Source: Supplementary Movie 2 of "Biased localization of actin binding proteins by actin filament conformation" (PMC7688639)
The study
The authors ask how actin-binding proteins come to sit on particular actin structures within a shared cytoplasm. They mutate the actin-binding domain of utrophin (tandem calponin homology domains, CH1–CH2), film the mutants in living HeLa and PLB cells, and measure single-molecule binding to actin filaments in vitro.

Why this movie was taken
It compares one mutant with the normal domain in the same live cell. The cells are PLB cells, a line differentiated with DMSO into motile neutrophil-like cells. Green is the unmutated utrophin domain (utrnWT, GFP fusion), often used as a general marker of filamentous actin. Magenta is the triple mutant Q33A T36A K121A (mCherry fusion): two changes at the CH1–CH2 interface that raise actin affinity, and one on the CH1 surface that contacts actin. According to the methods, live cells were imaged by confocal microscopy on fibronectin-coated glass at 37 °C. No drug treatment is mentioned. Single panel; the printed clock runs from 0 to 480 s over 49 frames, so about 10 s apart. No scale is given.

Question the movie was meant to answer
Where in a migrating cell does each of the two probes sit, and do their distributions match or differ over time?

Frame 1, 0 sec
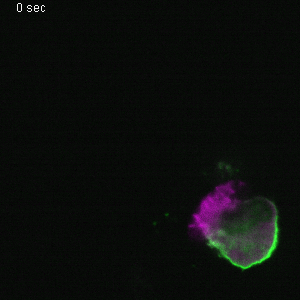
A neutrophil-like PLB cell moves by dividing its actin into two working regions. In such cells generally, Arp2/3 builds a branched, fast-turning-over network that pushes the front membrane outward, while myosin II contracts a thin membrane-bound cortex at the sides and rear. Both networks share one cytoplasm, so a freely diffusing actin-binding domain can sample either one. The experiment asks whether changing how utrophin's CH1–CH2 domain grips filaments is enough to change which network it occupies.

This cell is already polarized, and the two probes are already sorted. The triple mutant fills a broad, ragged-edged protrusion with short spikes, probably a lamellipodium and the presumptive front, although one frame cannot show direction. UtrnWT is scarce there and instead lines the smooth, rounded cortex on the opposite side in a thin, intense rim, as expected of a contractile rear. The two overlap at the flank where protrusion meets cortex, and both are dimmer and more diffuse in the cell body, probably including an unbound pool. Since the protrusion is presumably rich in F-actin, the weak utrnWT signal there suggests that this "general" marker under-reports some filaments. Whether the sorting follows the actin as the cell moves remains to be seen.

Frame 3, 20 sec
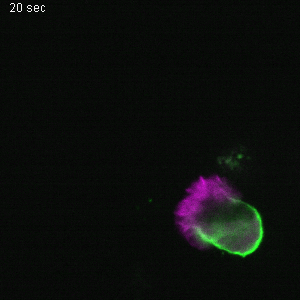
The cell is migrating with its mutant-rich protrusion in front, which settles the direction left open before: that protrusion is the leading edge, and the utrnWT-lined cortex is the rear. In 20 s the front advances and the rear retracts by similar amounts, about a fifth of a cell length, so protrusion and retraction are well coupled.

The front also widens into a crescent around the cell body. On one flank, new protrusion spreads outward past the utrnWT-lined cortex and carries mutant but little utrnWT. The triple mutant therefore reaches newly extended regions within a frame or two, probably by rebinding fresh filaments from the shared cytoplasm.

On the opposite flank, utrnWT brightens along a margin that was only faintly labelled at the start, extending the rim up to the edge of the protrusion. That cortex may be gaining filaments, or its existing filaments may be becoming more favourable for utrnWT, perhaps through contraction; these probes cannot separate the two.

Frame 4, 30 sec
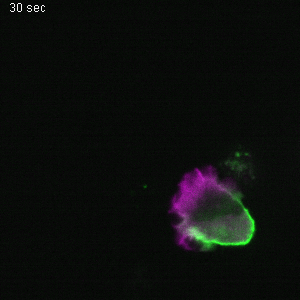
The front is no longer pushing as one sheet: the cell keeps extending its forward sector while the protrusion breaks up on one flank. The mutant-labelled forward edge advances, but a notch opens in the flanking lamellipodium and a dark gap separates its outer remnant from the cell body. Branched actin there has probably disassembled faster than it was rebuilt, although a ruffle lifting out of the confocal plane would look similar.

Beside this gap, both probes are bright together in a thick band at the base of the protrusion, and hazy utrnWT extends just outside the cortical rim on both flanks. UtrnWT thus appears where protrusion gives way to cortex, perhaps as ageing filaments lose branches or come under contraction. The overlap also shows that the mutant is not excluded from all utrnWT-rich actin.

The rear moves in about as far as the front advances and loses its rounded outline, consistent with cortical contraction. UtrnWT still lines it, so the sorting persists as the cell changes shape.

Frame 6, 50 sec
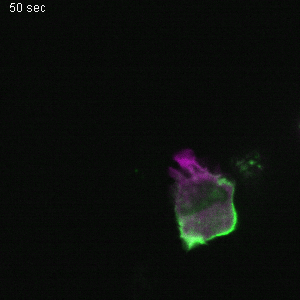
The cell is turning: it gives up the protrusion on its notched flank and puts its front into a narrower sector at the other end of that crescent. By 40 s both probes share the flank remnant; by 50 s the mutant-rich fringe is gone and utrnWT dominates a pointed, retracting corner that now belongs to the rear. This mutant, then both, then utrnWT sequence supports the idea that utrnWT follows as protrusive actin gives way to contractile cortex. Ageing of the same filaments, or their replacement by cortex drawn inward, would look alike. The corner stays put while the old rear moves in, so it is probably held by adhesion.

The remaining front still advances, but by 50 s it has split into mutant-rich lobes separated by gaps, suggesting patchy actin assembly. On the other flank, a hazy bulge of both probes at 40 s sharpens into a utrnWT-rich patch beside the protrusion. Both probes thus re-sort within 10–20 s, so neither is locked to one part of the cell.

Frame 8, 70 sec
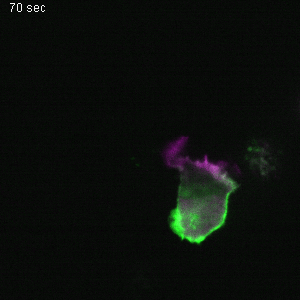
The rear cortex gives way locally and rebuilds. At 60 s a small bulge carrying mutant but almost no utrnWT lies outside the utrnWT-lined cortex beside the former corner; by 70 s it is a larger, rounded bump filled with intense utrnWT. This looks like a bleb: contraction probably pushed membrane off the cortex, and new actin then assembled beneath it. The mutant's early signal could be binding to the first filaments or simply unbound probe, and a delay between channels could exaggerate the lag. Still, mutant again precedes utrnWT, here at the rear, so filament age or state may matter more than position.

At the front, the lobes merge into a fan by 60 s, then the far end narrows into a dimmer, hooked extension while mutant-rich spikes persist along the rest. The utrnWT-rich patch on the flank regains mutant, with mutant ahead of it at 70 s, so utrnWT enrichment does not permanently end protrusion. Meanwhile the body narrows and the corner blunts, consistent with continued contraction.

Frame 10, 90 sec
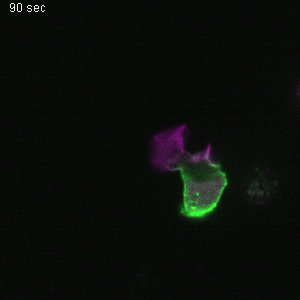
The cell is resolving its turn by keeping one front and converting the rest to cortex. The hooked extension, which looked dim and narrow at 70 s, was a growing front: by 90 s it has spread into a broad fan full of mutant with almost no detectable utrnWT. Elsewhere the old front shrinks to a small patch of both probes and one mutant-rich spike. At the flank corner, the shared signal gives way to a utrnWT rim by 80 s, repeating the earlier succession. UtrnWT also strengthens along the other flank up to the neck of the fan, where cortex meets protrusion.

The rear moves in roughly twice as far as the fan advances, shortening the body, so contraction is probably catching up with protrusion. The rear bump has flattened into the cortex by 80 s, supporting the bleb reading, since blebs typically retract once their cortex rebuilds. UtrnWT puncta sharpen inside the rear half; they could be actin-coated vesicles or folded cortex.

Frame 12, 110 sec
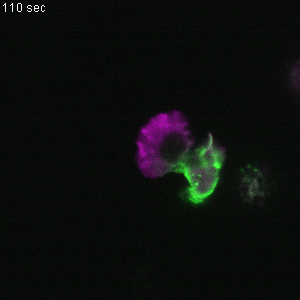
The cell commits to its new front and begins moving its bulkiest contents into it. The fan grows into a broad crescent of mutant-rich lamellipodium, brightest in patches near its advancing edge, with almost no utrnWT. Behind it a round zone poor in both probes appears at 100 s and enlarges by 110 s, while a mutant-poor zone that occupied the front half of the cell body shrinks. At 100 s the two meet at the neck, and both hold about half the mutant signal of the cytoplasm. They are therefore probably two parts of one nucleus, whose leading lobe is passing through the neck; no DNA label confirms this.

The rear advances about as far as the front, while the body narrows. UtrnWT intensifies at the neck and lines a layered, wrinkled rear, as expected if contraction folds slack cortex and pushes the contents forward.

The old front gives the clearest succession yet. Its mutant-rich spike lengthens by 100 s, then stays in place and carries both probes by 110 s, while utrnWT fills the surrounding remnant. Because the spike persists, cortex drawn inward is a less likely explanation here; ageing or changed strain of its filaments fits better, although filament turnover within it remains possible.

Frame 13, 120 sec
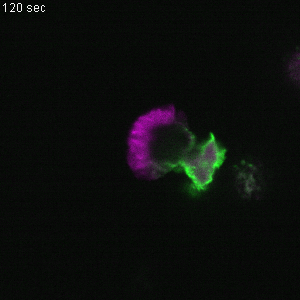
The presumed nucleus completes its passage through the neck as the last of the old front turns into cortex. The probe-poor zone now fills most of the space behind the lamellipodium, and the mutant-poor zone that lay in the rear body is gone, leaving cytoplasm with diffuse mutant inside a utrnWT rim. A large organelle squeezed forward by contraction explains this exchange better than cytoplasm merely cleared of filaments, because one zone empties as the other fills. A thin, punctate utrnWT rim now lines the cortex behind it.

The spike that carried both probes is utrnWT-dominated by 120 s, with its tip still in place: over 20 s its utrnWT signal has risen about ninefold while its mutant signal has halved. This completes the succession on a persistent structure and leaves the mutant concentrated in one crescent-shaped lamellipodium.

The rear draws in about as far as the front advances. At the crescent's flanks, mutant fades abruptly on one side and mixes with utrnWT on the other, so protrusion is probably being trimmed there as it concentrates forward.

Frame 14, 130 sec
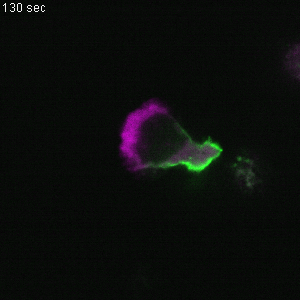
The cell is streamlining into a typical migrating neutrophil shape, with a broad lamellipodium, a bulky body and a tapered, utrnWT-lined uropod-like tail. The front now advances more than the rear tip, while the rear body contracts mainly sideways: its lower corner draws in and the old spike shortens to a small utrnWT-positive nub, probably as its filaments are dismantled or pulled into the cortex.

The neck's deep indentation opens into straighter flanks, and the punctate cortex behind the probe-poor zone becomes a thin, taut-looking utrnWT line. Cytoplasm with diffuse mutant now fills a wedge behind that zone, probably squeezed forward by rear contraction.

The mutant-rich lamellipodium thins by about a quarter because its inner boundary advances faster than its outer edge. Older actin may be disassembling there, or the body may be pressing into it. UtrnWT does not accumulate visibly along that inner boundary, so ageing behind the front alone does not guarantee its enrichment; the handover appears instead at the flank, where mutant grades into utrnWT-lined cortex.

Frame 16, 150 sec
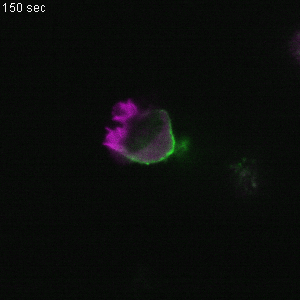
The cell pulls in its tail and becomes compact again, so the uropod-like shape was brief. By 140 s the tail has shrunk to a crumpled, utrnWT-rich knot; by 150 s a thin, smooth utrnWT cortex closes off the rear, with only an out-of-focus haze of utrnWT behind it. The knot was probably folded cortex that was absorbed or lifted off the glass, although a remnant left behind would look similar. The rear moves in two to three times as far as the front advances, and cytoplasm with diffuse mutant spreads into the rear body, as expected if contraction emptied the tail forward.

The front still advances, but its sheet turns jagged and then splits into two mutant-rich lobes, suggesting locally failing actin assembly, or ruffling out of the confocal plane. Both flanks of the crescent are lost: on the tail side, a faint corner of both probes at 140 s becomes smooth utrnWT-lined cortex, repeating the handover there.

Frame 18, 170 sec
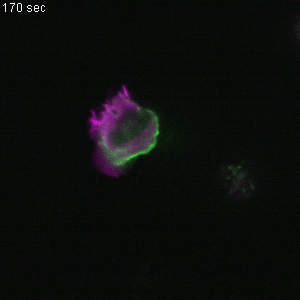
The cell restores a continuous front and begins pushing out a second site on its flank. The two lobes rejoin by 160 s into a jagged, mutant-rich sheet with spikes, so their separation was a passing local failure of assembly or a ruffle. By 170 s some utrnWT overlaps mutant toward the sheet's base, while the outer edge and spikes remain mutant-dominated. This fits utrnWT joining older actin behind the front, which was not evident at 130 s.

On the flank, faint mutant signal outside the cortex grows steadily into a smooth, hazy bulge with little utrnWT. At its base, the sharp utrnWT rim broadens into a patch of both probes. The bulge could be a bleb leaving its old cortex behind, or a new lamellipodium partly out of focus.

Front and rear advance about equally, and the rear cortex wrinkles, probably from contraction. The haze behind it fades while drifting along with the cell, so the tail was not simply left on the glass; it is either being absorbed or trailing above the focal plane.

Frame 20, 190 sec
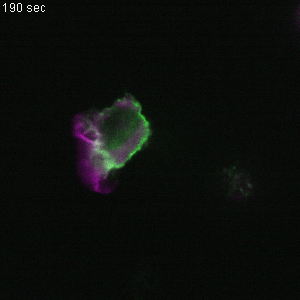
The cell is turning again, moving its front from the jagged sheet to the flank bulge. The bulge keeps spreading while the sheet collapses over most of its width, leaving one mutant-rich lobe beside the bulge. The bulge is probably a new lamellipodium: it stays mutant-rich and gains bright ridges, whereas the rear bump filled with utrnWT within about 10 s. The ridges could be folds or denser actin, and a bleb that later builds actin is not excluded.

The abandoned front repeats the handover: its tallest spike carries both probes by 180 s, then shortens into a utrnWT-lined margin with some mutant inside by 190 s. UtrnWT also intensifies between the bulge and body, where pre-existing cortex may be compressed or strained.

The new leading side advances about twice as far as the rear, so protrusion now outpaces retraction. The presumed nucleus stays poor in mutant but carries a faint utrnWT haze, either inside it or from out-of-focus cortex.

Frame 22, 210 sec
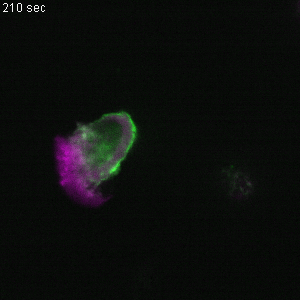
The cell completes its turn and repolarizes around one front. By 200 s the flank bulge and the neighbouring lobe have merged into a broad, mutant-rich lamellipodium, which by 210 s pushes forward with a textured, jagged edge. The bright ridges inside the bulge are gone, so they were probably transient folds or the overlap of two sheets. Continued spreading without utrnWT filling the outer region makes a simple bleb less likely.

The utrnWT band separating bulge from body contracts into a patch and short spur at 200 s, then gives way to a diffuse zone of both probes by 210 s. The old cortex there was probably dismantled or drawn inward, opening the body to the new front. UtrnWT-rich actin is therefore reversible as well.

Front and rear now advance by similar amounts. The abandoned front becomes smooth, utrnWT-lined rear cortex, while diffuse mutant forms a continuous band beneath it, probably cytoplasm around the presumed nucleus.

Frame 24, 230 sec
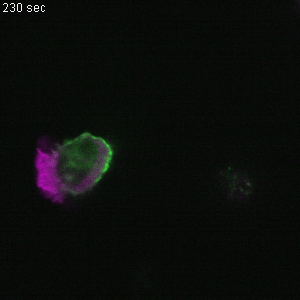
The cell keeps its new direction but trims its front at both flanks, becoming compact and round-bodied. The lamellipodium still extends into the gap on its lagging flank at 220 s, then loses that horn by 230 s, leaving a narrower, more evenly mutant-rich sheet. On the opposite flank, a patch of both probes becomes a utrnWT-rich tuft by 220 s and a thin utrnWT rim by 230 s, another case of the handover. A dim mutant lobe beside it could be fading lamellipodium or a ruffle out of focus.

The rear moves in slightly farther than the front advances, and the body pushes up against the lamellipodium. As it does, the broad zone of both probes behind the front narrows to a band at 220 s and largely disappears by 230 s. That actin was probably dismantled or displaced as contraction pressed the presumed nucleus forward. Overlap at the front's base is therefore transient and does not always mature into utrnWT-rich cortex.

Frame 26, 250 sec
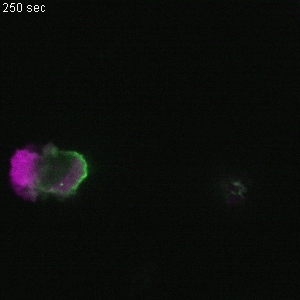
The cell settles into steady, straight migration: front and rear advance equally, about a third of a cell length in 20 s, as the body narrows. The lamellipodium stays mutant-rich and deepens slightly, so assembly at its edge probably outpaces loss at its base.

Handover continues on both flanks. A tip of mutant-rich fringe is replaced at nearly the same spot by a faint utrnWT-positive spur at 240 s, which is mostly gone by 250 s. On the opposite flank, a small patch of both probes stays almost fixed to the glass as the cell passes, then swells into a hazy tuft, perhaps an adhered, retracting ruffle.

Diffuse mutant spreads from a rear band into a wedge, probably cytoplasm filling space as the presumed nucleus shifts forward within the body. UtrnWT over that nucleus fades within 20 s, favouring out-of-focus cortex over probe inside it. A single utrnWT punctum in the rear at 250 s may be an actin-coated vesicle.

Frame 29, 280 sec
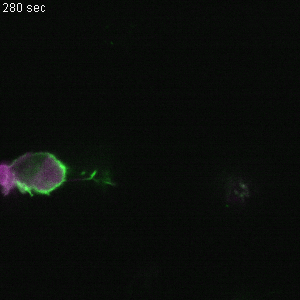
The cell's rear nearly stalls as its body rounds up and the front part still in view narrows to a neck. The rear covers about an eighth of a cell length in the 10 s to 260 s, slightly less in the next, and only a few percent by 280 s, while its utrnWT rim brightens, perhaps from stronger contraction or a sharper focal plane. The leading edge leaves the field after 250 s, so front speed and rear speed can no longer be compared.

On one flank, the mutant-rich sheet separates into a loose flap at 270 s and is gone from view by 280 s. Beside it, a patch of both probes becomes a sharp utrnWT-rich edge with a spur, another handover.

Behind the cell, a thread more than half a cell length long is barely visible at 270 s and distinct by 280 s. Near the body it carries faint mutant with little utrnWT; farther back it bears bright utrnWT-rich rods within a haze. It is probably a retraction fibre or tail remnant that trailed above the focal plane and is now coming into focus, since other specks appear on the glass simultaneously.

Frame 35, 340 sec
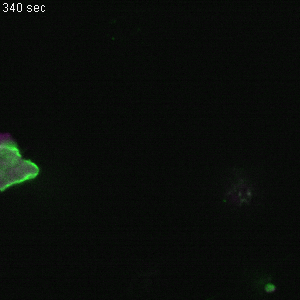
The cell resumes pulling its rear forward, but unevenly and at only about half its pace during steady migration. The rear barely moves by 290 s, speeds up to 310 s, slows again to 330 s and then picks up by 340 s. Its rounded cortex becomes blunt, then a tapered tail still rimmed by utrnWT, consistent with contraction along the sides. The probe-poor presumed nucleus moves toward the front, with mutant and utrnWT haze behind it; one utrnWT punctum travels with the cytoplasm.

The trailing thread's utrnWT rods shift slightly toward the cell by 290 s and mostly vanish by 300 s, while a few spots and a haze follow the rear until about 320 s. This suggests a fibre being reeled in, although lifting out of focus would look similar.

On one flank, a mutant-rich lobe at 300–310 s carries both probes by 320 s and becomes a utrnWT-rich edge by 330 s. By 340 s a mutant cap lies outside that edge, so protrusion and handover probably continue side by side. The front remains out of view.

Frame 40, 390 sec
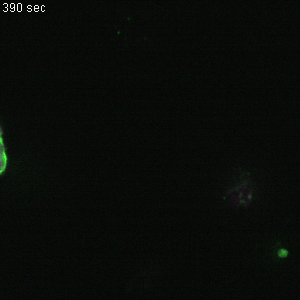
The cell finishes absorbing its tapered tail, then its rear slows again, so retraction is stop-and-go. Over the first 20 s the tail tip moves fast and the notch in its flank straightens, while a small utrnWT-positive tuft gathers at the tip, probably slack cortex crumpling under contraction. By 370 s the tuft is mostly gone and the rear is smooth and rounded; it then advances at about half the earlier rate. Tail recoil, perhaps after adhesions release, may explain the faster phase.

On the flank, the mutant cap shrinks as both probes mix beneath it at 360 s, then by 370 s it reaches farther outward above a utrnWT-rich base. Renewed protrusion can therefore follow partial handover. The opposite side draws inward, so the cell may be turning toward the cap, but its front is hidden. By 390 s only a utrnWT-lined sliver of rear remains in view, too little to show whether the cap persists.

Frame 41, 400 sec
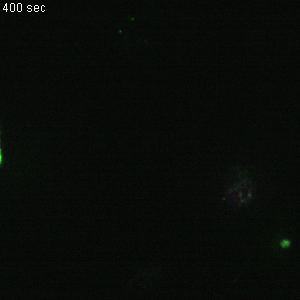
The cell keeps drawing its rear forward and has almost left view: the rounded sliver seen at 390 s is now a thin edge. What remains is utrnWT-rich, so the rear cortex keeps its probe preference up to the last visible strip. Too little cytoplasm remains to judge the mutant, and the fate of its flank cap stays unresolved.

Far behind the cell, a faint mottled patch holds its place, with small spots of both probes and a mutant-rich pocket at one edge. It is probably the underside of a second expressing cell mostly above the focal plane: until about 170 s it wandered by roughly a third of a cell length, which membrane left on the glass would not do. A fainter patch elsewhere has stayed put since the start and could be such residue.

A compact, utrnWT-rich body has travelled some eight of its own diameters since entering the field about 100 s ago, on a fairly steady course at roughly half the crawling cell's best speed. With its surrounding haze, it is probably the tip of another moving cell, although a drifting fragment is possible. Neither object yet shows a clear front–rear axis.

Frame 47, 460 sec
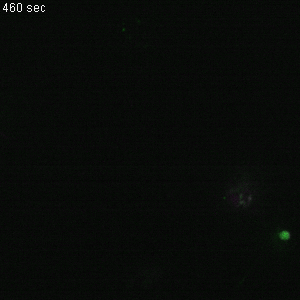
The migrating cell has left, probably still crawling: its last utrnWT-lined strip is gone by 410 s, and only a fading out-of-focus haze marks where it was. Front, rear and handover can no longer be followed. At 460 s a trace of mutant touches that margin, too faint to call a returning protrusion.

The mottled patch, probably a second cell's underside, holds the same arrangement of spots and mutant-rich pocket for 60 s, so its contact with the glass is now quiet. The whole patch dims by nearly a fifth at 460 s, most likely a small focus change. Its pocket is only about an eighth as bright in mutant as the crawling cell's lamellipodium, so it may be unbound probe in an out-of-focus volume and cannot test whether mutant-rich actin must hand over to utrnWT.

The compact utrnWT-rich body has stopped its steady travel and wanders back and forth within about one and a half diameters, as a stalled cell tip or a loosely held fragment would. A thin utrnWT strand nearby comes and goes, perhaps a fibre swaying through focus.

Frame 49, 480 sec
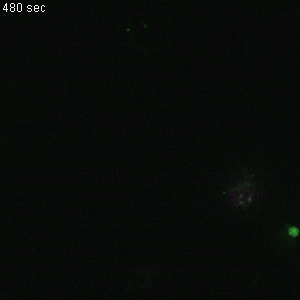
The probable second cell shows no lasting change: its mottled underside regains by 470–480 s the brightness it had before the dip at 460 s. The utrnWT-containing mesh and the second mutant-rich pocket between its spots match their appearance over the preceding minute, and the spur beside them has come and gone before. A brief focus shift explains this better than new actin assembly or spreading, and no polarized front forms.

The compact utrnWT-rich body shifts by about one diameter in one direction, so it is not firmly attached. The thin strand vanishes at 470 s and reappears displaced, consistent with a swaying fibre.

The mutant trace at the margin is gone by 470 s, so the crawling cell shows no sign of returning. Its record still carries the answer: mutant marks fresh protrusion, utrnWT marks rear cortex and retracting edges, with overlap during handover. Whether filament age, strain or bound partners drives that sorting remains unresolved here.

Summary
A crawling neutrophil-like cell divides its actin into networks that, in other work on such cells, are built by Arp2/3 at the front and organized by RhoA and myosin II at the rear (PMC8595366). Here the triple mutant fills the lamellipodium while utrnWT lines the rear cortex, from 0 s until the front leaves view after 250 s. The cell turns at 40–90 s, keeping one end of its protrusion, and again at 170–210 s, when a flank bulge becomes the new front. Abandoned protrusions pass from mutant-rich, through both probes, to utrnWT-rich, often within 10–20 s. UtrnWT-rich actin is also reversible: the band behind the new front dissolves by 210 s. After the first turn, a mutant-poor zone, probably the nucleus, passes through the neck into the new front (90–120 s) as the rear body shrinks, probably by contraction. The cell moves steadily until 250 s; its rear nearly stalls at 280–290 s, then moves stop-and-go and is gone by 410 s. A mottled patch that wandered until about 170 s is probably a second cell barely touching the glass. Both probes can probably sample the shared cytoplasm, so sorting likely reflects local filament state.

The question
The probes differ clearly. The mutant sits in leading protrusions and utrnWT in rear and side cortex (0, 90, 170 and 280 s), with overlap at protrusion bases, flanks and retracting edges. In well-formed lamellipodia the mutant is about twice as bright as in the cell body, whereas utrnWT there is far dimmer than in the body. An unbound probe would not be expected to brighten in a thin sheet, so the mutant is probably bound there. Distributions re-sort whenever the cell turns (40–90 and 170–210 s), so the difference persists while its location moves. The movie answers where each probe sits for this one cell, until its front exits.

It answers why only partly. There is no independent F-actin label, fluorophore swap or unbound reference, so free mutant in thick regions and the contribution of each mutation stay unresolved. A companion PLB movie helps: utrnΔN, shown in the same channel, overlaps utrnWT much more closely (typical within-cell pixel correlation about 0.8, against about −0.1 here). The labelling scheme alone therefore does not produce this separation. Yet utrnΔN also outweighs utrnWT in thin fronts, so utrnWT's scarcity there may account for part of it. That CH1–CH2 domains can tell filament states apart has been proposed for another family member, Shot (PMC11058685).

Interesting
1. Handover on a persistent structure: one spike stays in place while going from mutant-rich to utrnWT-rich (90–120 s); between 100 and 120 s its utrnWT rises about ninefold as its mutant halves. Ageing or strain of its filaments could drive this, or turnover within it. I am confident of the sequence, not the cause. Test: photoactivate actin there while imaging both probes, with Arp2/3 or myosin II inhibited.

2. Mutant first in a probable bleb: a rear bump carries mutant at 60 s, fills with utrnWT by 70 s as mutant fades, and flattens by 80 s. Filament age might then matter more than cell position. Confidence is low: it is one event, and the early mutant is no brighter than the cytoplasm, so it may be unbound. Test: induce blebs by laser ablation of the cortex, with a cytosolic reference and swapped fluorophores.

3. A trailing thread sorted along its length (280–290 s): faint mutant near the body, utrnWT-rich rods farther back. The distal filaments may suit utrnWT because they are old or under tension. In the companion movie, rear fibres are instead rich in utrnΔN toward their tips, so such fibres do not favour utrnWT over every mutant. Confidence is moderate for the enrichment, low for the cause. Test: image the thread in three dimensions with a total F-actin stain, then sever it and track utrnWT.

